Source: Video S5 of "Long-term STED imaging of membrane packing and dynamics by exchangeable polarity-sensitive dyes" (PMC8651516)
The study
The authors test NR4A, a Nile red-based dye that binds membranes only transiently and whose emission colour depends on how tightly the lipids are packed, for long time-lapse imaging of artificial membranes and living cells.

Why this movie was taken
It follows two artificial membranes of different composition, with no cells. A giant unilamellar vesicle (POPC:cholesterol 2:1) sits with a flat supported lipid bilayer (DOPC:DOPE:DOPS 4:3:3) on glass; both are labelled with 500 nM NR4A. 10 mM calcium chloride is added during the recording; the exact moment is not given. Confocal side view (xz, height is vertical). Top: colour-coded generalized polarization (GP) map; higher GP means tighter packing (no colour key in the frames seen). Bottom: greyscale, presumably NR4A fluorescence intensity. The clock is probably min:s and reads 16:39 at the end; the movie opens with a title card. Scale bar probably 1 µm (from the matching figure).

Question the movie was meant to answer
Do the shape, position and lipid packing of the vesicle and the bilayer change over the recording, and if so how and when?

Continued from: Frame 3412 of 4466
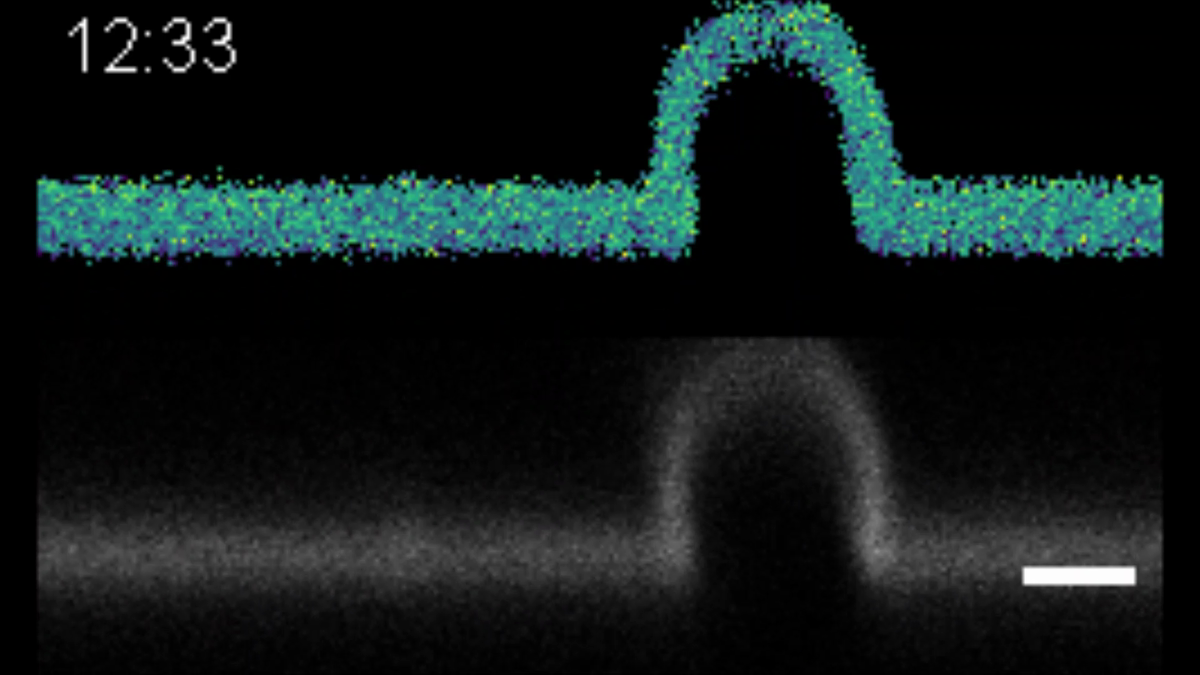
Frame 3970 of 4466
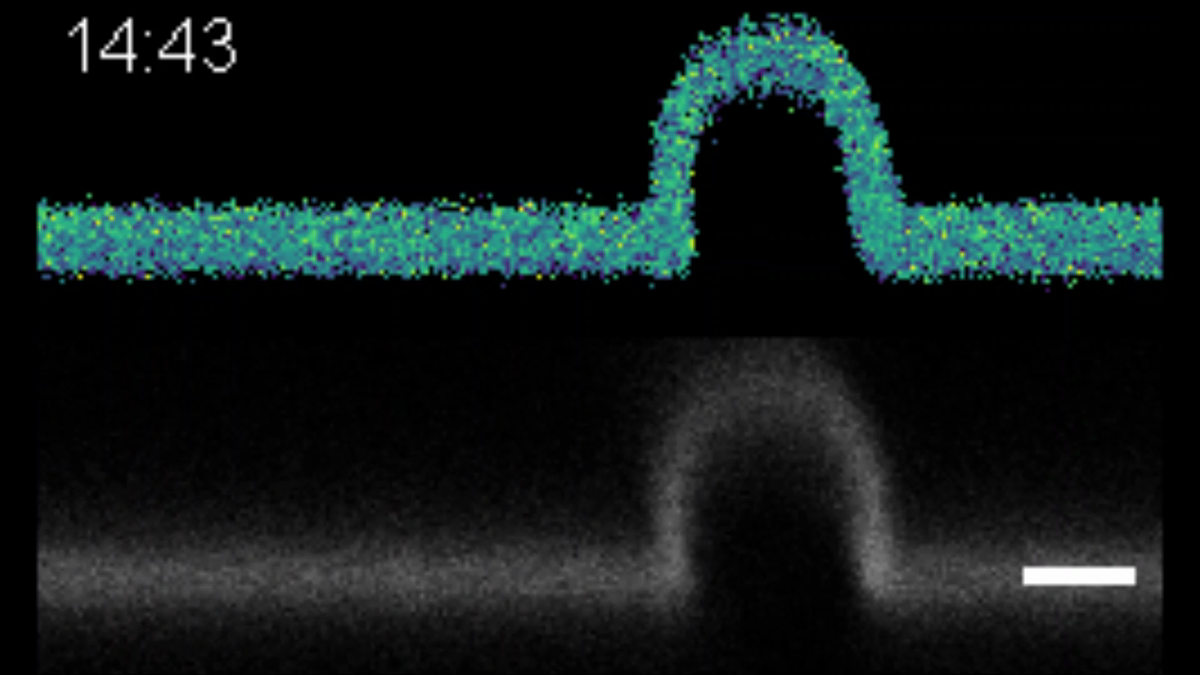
The fused dome and bilayer hold nearly steady for another two minutes, so nearly 13 minutes after opening the structure neither drains, reseals nor collapses. The dome's crown keeps its height above the bilayer to within about 0.1 µm, and the neck, about 1.5 µm wide, opens by only a few hundredths of a micrometre, more slowly than in the first minutes; the scene's 0.2 µm sinking is focus drift.

I explained this mainly by water escaping slowly beneath the bilayer, but that is incomplete. Water also crosses lipid membranes directly: in DOPC–cholesterol bilayers the permeability is about 70 µm/s [PMC10945484], so an osmotic imbalance of tens of millimolar should visibly change a body this small within a minute. The steady size therefore suggests the inside and outside are near osmotic balance, with little membrane tension pressing the dome flat.

The second vesicle's remnant stays at its spot and loses about half its remaining brightness over these two minutes, which supports slow absorption or shedding of a pinned scrap.

NR4A reports closely matching GP in dome and bilayer throughout, so the mixed lipids show no sign of separating.

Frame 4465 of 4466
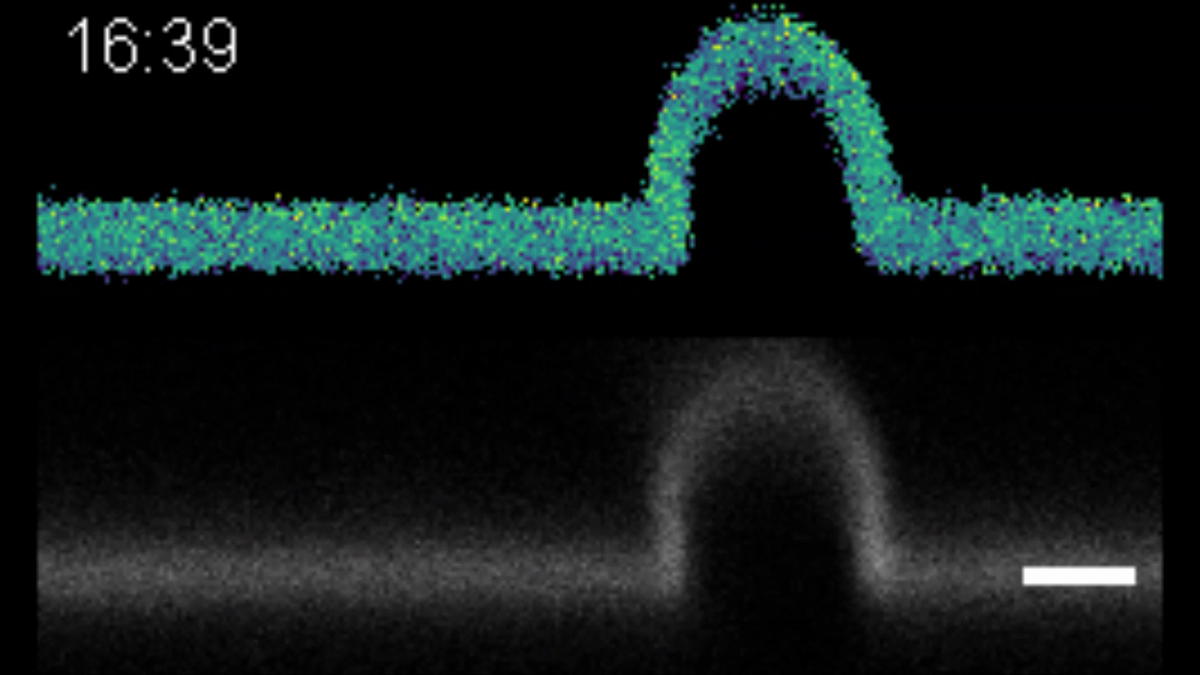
The fused dome persists to the end of the recording, about 14.5 minutes after the first vesicle opened. Within these last two minutes it barely changes, but since opening its shape has relaxed: the neck's clear gap has widened from about 1.1 to 1.5 µm and the crown has sunk by almost 0.2 µm. The section broadens at the base as it narrows near the top, so if the dome is round its volume has stayed constant within a few per cent. The trapped water thus shows no measurable net outflow, while the narrow neck gives way to nearly upright walls.

NR4A reports closely matching GP in dome and bilayer. One dome wall reads slightly high around 16:00, but the raised part shifts between scans, so lasting lipid separation remains unsupported. The second vesicle's remnant is now only a trace at the same spot, which fits slow absorption.

Overall, the first vesicle mixed lipids before opening and survived, while the second, after only a slow loss of packing, opened still tightly packed and was lost. Prior mixing may have favoured a stable neck, but this is one example of each. Without a marked calcium addition or a calcium-free control, the movie alone cannot show that calcium triggered either event.

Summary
NR4A, which exchanges between membrane and solution, reports lipid packing in a cholesterol-rich vesicle and the PS-containing bilayer beneath it. Until about 01:10 the vesicle sways while docked, its walls more tightly packed than the bilayer but slowly loosening. Then the swaying nearly stops and GP falls steeply, almost matching the bilayer by 01:32, suggesting hemifusion with lipid exchange. By 02:04 the membrane at the contact opens, leaving a dome continuous with the bilayer.

The dome persists to 16:39 while relaxing slowly: its neck's clear gap widens from about 1.1 to 1.5 µm, fastest in the first minutes, and its crown sinks by almost 0.2 µm. If it is round, its volume stays nearly constant.

A second, tightly packed vesicle appears just after 07:12, loosens slowly while docked, opens at 09:56 and is gone by 09:58, probably ruptured. GP rises in bilayer and dome, then fades by about 10:13; a pinned remnant fades over minutes.

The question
Yes: shape, position and packing change, mainly in the vesicles. The first vesicle loses packing slowly while docked and steeply between 01:10 and 01:32 (frames 442–712), opens by 02:04 (712–721), then becomes a persistent dome that spreads at its base (721, 2035, 4465). The bilayer stays flat on the glass, opens beneath each vesicle, reseals where the second disappears, and shows only a GP rise lasting some 15 seconds (2737–2806). The scene's vertical drifts and jumps are focus changes.

The movie answers what changed and when clearly, but why only partly. It supports fusion, yet calcium addition is unmarked and there is no calcium-free control. NR4A does not directly track lipids or contents.

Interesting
1. The first vesicle loses its packing before opening, whereas the second opens while still tightly packed and vanishes. Prior lipid mixing may favour a stable neck. Both also loosen slowly while docked, for an unknown reason. Confidence is high for the packing changes and low for the link to survival, with one example each. Many vesicles could be followed with non-exchanging lipid labels and a trapped soluble dye.

2. The dome stays inflated for 14.5 minutes while its base spreads and its crown sinks, at nearly constant estimated volume. Near osmotic balance may hold the water in while the neck relaxes or adhesion to the glass draws it outward. The widening is well supported, and broadening below with narrowing above argues against a simple shift of the imaging plane; the volume assumes a round dome, and the cause is a guess. Volume imaging during osmotic steps, with photobleaching across the neck, would test balance and continuity.

3. As the second vesicle disappears, GP rises in bilayer and dome, is lower with distance from the site, and decays over several scans. Its cholesterol-rich lipids have probably spread and been diluted, reaching the dome through its continuous membrane. Confidence is moderate, because NR4A reports packing rather than lipid identity. Faster imaging with labelled vesicle lipid would show whether a front spreads from the rupture.

